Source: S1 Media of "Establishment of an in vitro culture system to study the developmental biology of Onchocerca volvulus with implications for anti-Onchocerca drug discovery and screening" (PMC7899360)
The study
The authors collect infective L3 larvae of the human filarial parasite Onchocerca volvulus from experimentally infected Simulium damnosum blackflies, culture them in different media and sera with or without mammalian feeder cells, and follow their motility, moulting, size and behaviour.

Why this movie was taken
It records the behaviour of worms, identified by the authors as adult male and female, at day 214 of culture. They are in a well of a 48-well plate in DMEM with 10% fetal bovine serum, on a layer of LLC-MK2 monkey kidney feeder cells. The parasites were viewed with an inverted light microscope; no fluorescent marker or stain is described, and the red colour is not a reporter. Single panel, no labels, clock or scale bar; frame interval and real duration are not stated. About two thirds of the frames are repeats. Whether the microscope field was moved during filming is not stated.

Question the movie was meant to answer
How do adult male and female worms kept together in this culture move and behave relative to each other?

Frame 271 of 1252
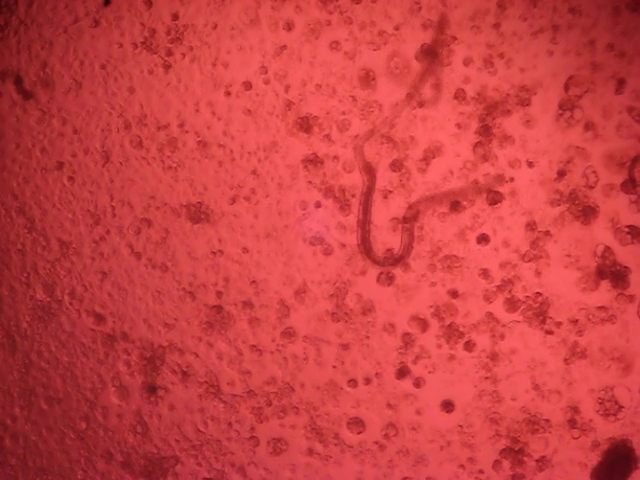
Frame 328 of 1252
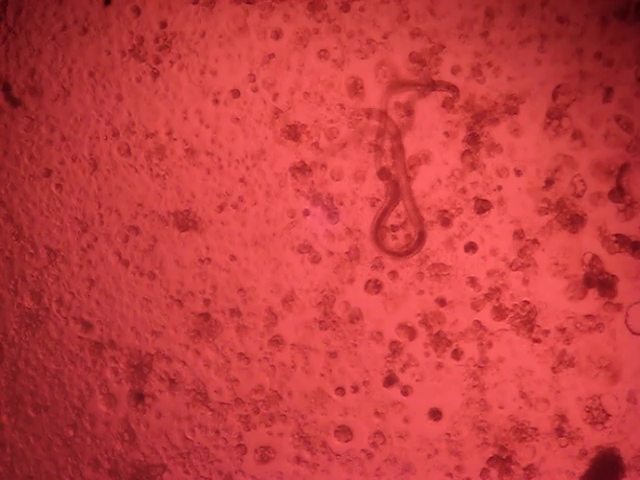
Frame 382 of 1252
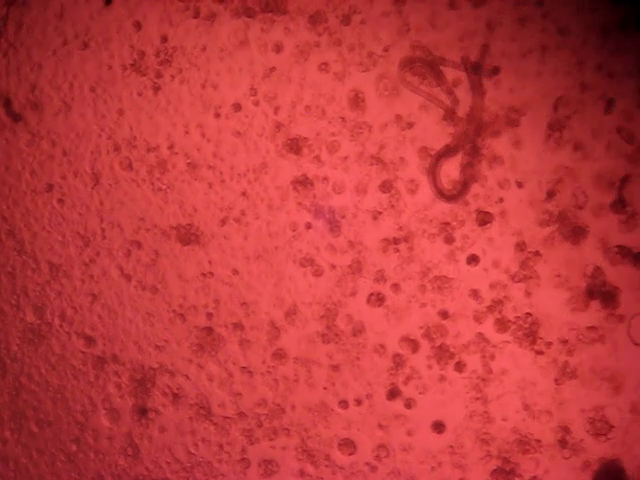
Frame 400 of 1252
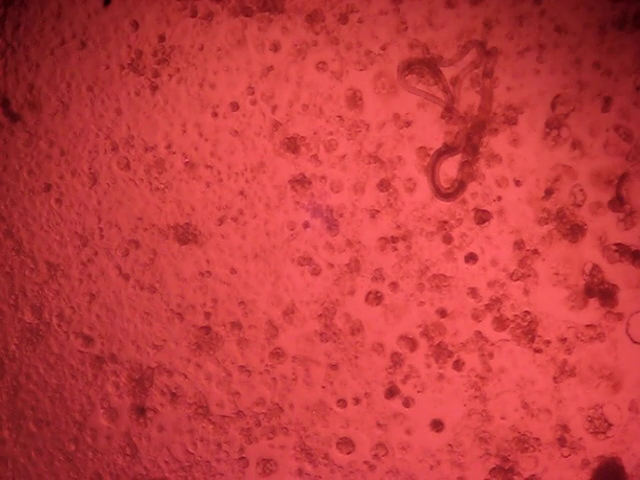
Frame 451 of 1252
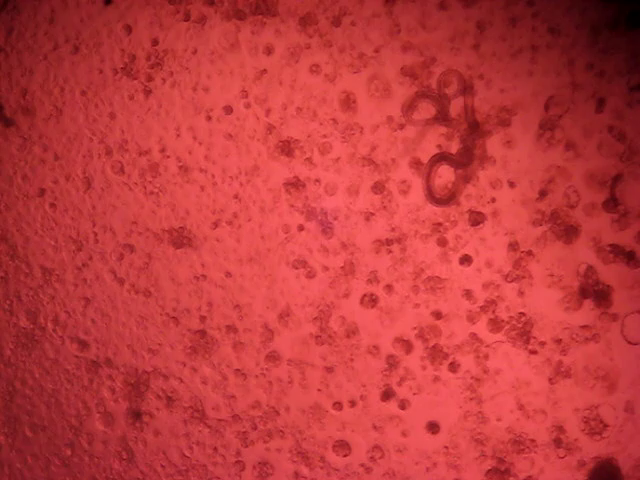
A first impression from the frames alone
Only three free ends are ever seen, so one end of the slim worm may always be held inside the tangle. Two worms have four ends. The frames and notes show three ends at once several times (about 289-304, 523-550, 673-691, 796-805, 1180-1222) but never a clear fourth, even when the chain is stretched out. The slim strand swings freely at one end while its other end seems to stay buried at the same place. Filarial males have a coiling tail that grips the female during mating, and the female vulva opens near the head end. A male held tail-first near the female's front end would give this three-ended picture. Loose knotting should expose the fourth end sooner or later as the knot is worked. The mating reading is inference; a hidden or defocused fourth tip is the main alternative.

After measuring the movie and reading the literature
Paired river blindness worms: fourth end possibly visible
In one filmed pair the slim worm stays wrapped around one end of the stout worm, as the paper already reports, but the idea that its other end is always hidden is doubtful because a small hooked tip seems to show briefly.

The tests this claim most needs, a focus stack and identification of the fourth end, cannot be run on this movie. The one test I could run on the possible fourth end, a brightness profile, failed its control: a known bend of the same limb looks the same. An unbiased count of ends over a regular frame sample could not be made either, because no more pictures could be shown.

What is seen. In 24 of 24 enlarged frames, chosen for clarity, the slim strand leaves the end segment of the stout worm on its narrow side. Three free ends at once recur, for example at 289-310, 529-550, 676-691 and 1156-1183. So the three-ended picture is real in this one pair.

The stronger claim, that a fourth end never shows, is doubtful. In 5 of 418 kept frames, 250-262, a slim hook ends in a rounded dark cap beside the stout worm, and in frame 262 four ends can be pointed to together. Against it, the gap between cap and stout worm narrows or vanishes on the facing side. I put a true fourth tip at about 0.6.

The coil lies in the terminal 17% of the stout worm's projected length at 262. In seven hand-read frames the exit point ranges from 0.96 to 0.46 of the end segment, so the strand is not visibly fixed at one point, though foreshortening may contribute.

What it may mean. Sex, head or tail, vulva contact and spicule insertion are all untested here. The authors supply the reading: Fig 6, two days earlier, labels the male posterior end on the vulva region near the female front end, and the text cites this movie for it. They say mating was not proved. Their Figs 8 and 9 captions, however, place the vulva at about midbody, which does not fit a coil near one end. I leave that conflict open.

Other movies. One of two shows a similar knot on the narrow end, possibly in the same animals; the other is hidden by debris. There is no unpaired control.

Prior work. The nearest paper is the source itself. C. elegans males also keep the curled tail on a moving partner. My searches found no other open account of filarial mating posture, which is weak evidence.

Verdict. The attachment is already published; the permanently hidden end is unproved and probably wrong; the shifting exit point is tentative.

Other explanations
1. Loose entanglement without specific grip, 0.25. For: coil rearranges (0.96 to 0.46); vulva location is inconsistent in the paper. Against: same end segment in 24 of 24 selected frames; 82 days of attachment reported.
2. The hook is a body bend going out of plane, so the fourth end does stay hidden, 0.4. For: bend control looks alike and the gap is incomplete. Against: rounded, tip-like cap beside the stout worm in four successive kept frames.
3. Slim worm held by its head, tail free, 0.2. For: ends not identifiable. Against: Fig 6 labels.
4. Same-sex pair or injured worm with a constriction, 0.05. Only the authors' sexing speaks against it.
Rivals overlap and do not sum to one.

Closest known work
PMC7899360 (source, opened): same pair type, same claim of male tail at the vulva region. Left as new: only the count of visible ends and the shifting exit point in S1.
PMC2715377 (opened in passages): C. elegans males keep a curled tail on a moving partner and insert spicules at the vulva. Same tail-first logic; different species and a hermaphrodite partner.
PMC5930424, PMC8518880, PMC7615855: search results only, not opened; openings do not mention mating posture.

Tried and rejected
Brightness profile as a test of a true tip: failed its control, because a known bend looks the same; now used only as description. Frames 1180-1216: the dark rod at 1204-1216 is best read as the stout far end pushing past the knot and the finger at 1189-1213 as the folded slim strand; not counted as extra ends. Pointed projection 574-610 becomes the lower-left arm by 664-682. Frames 1000-1024 too blurred. A regular 42-frame sample was made but its pictures could not be displayed, so no unbiased end count exists. No automatic tip counter: debris and focus make it unreliable.

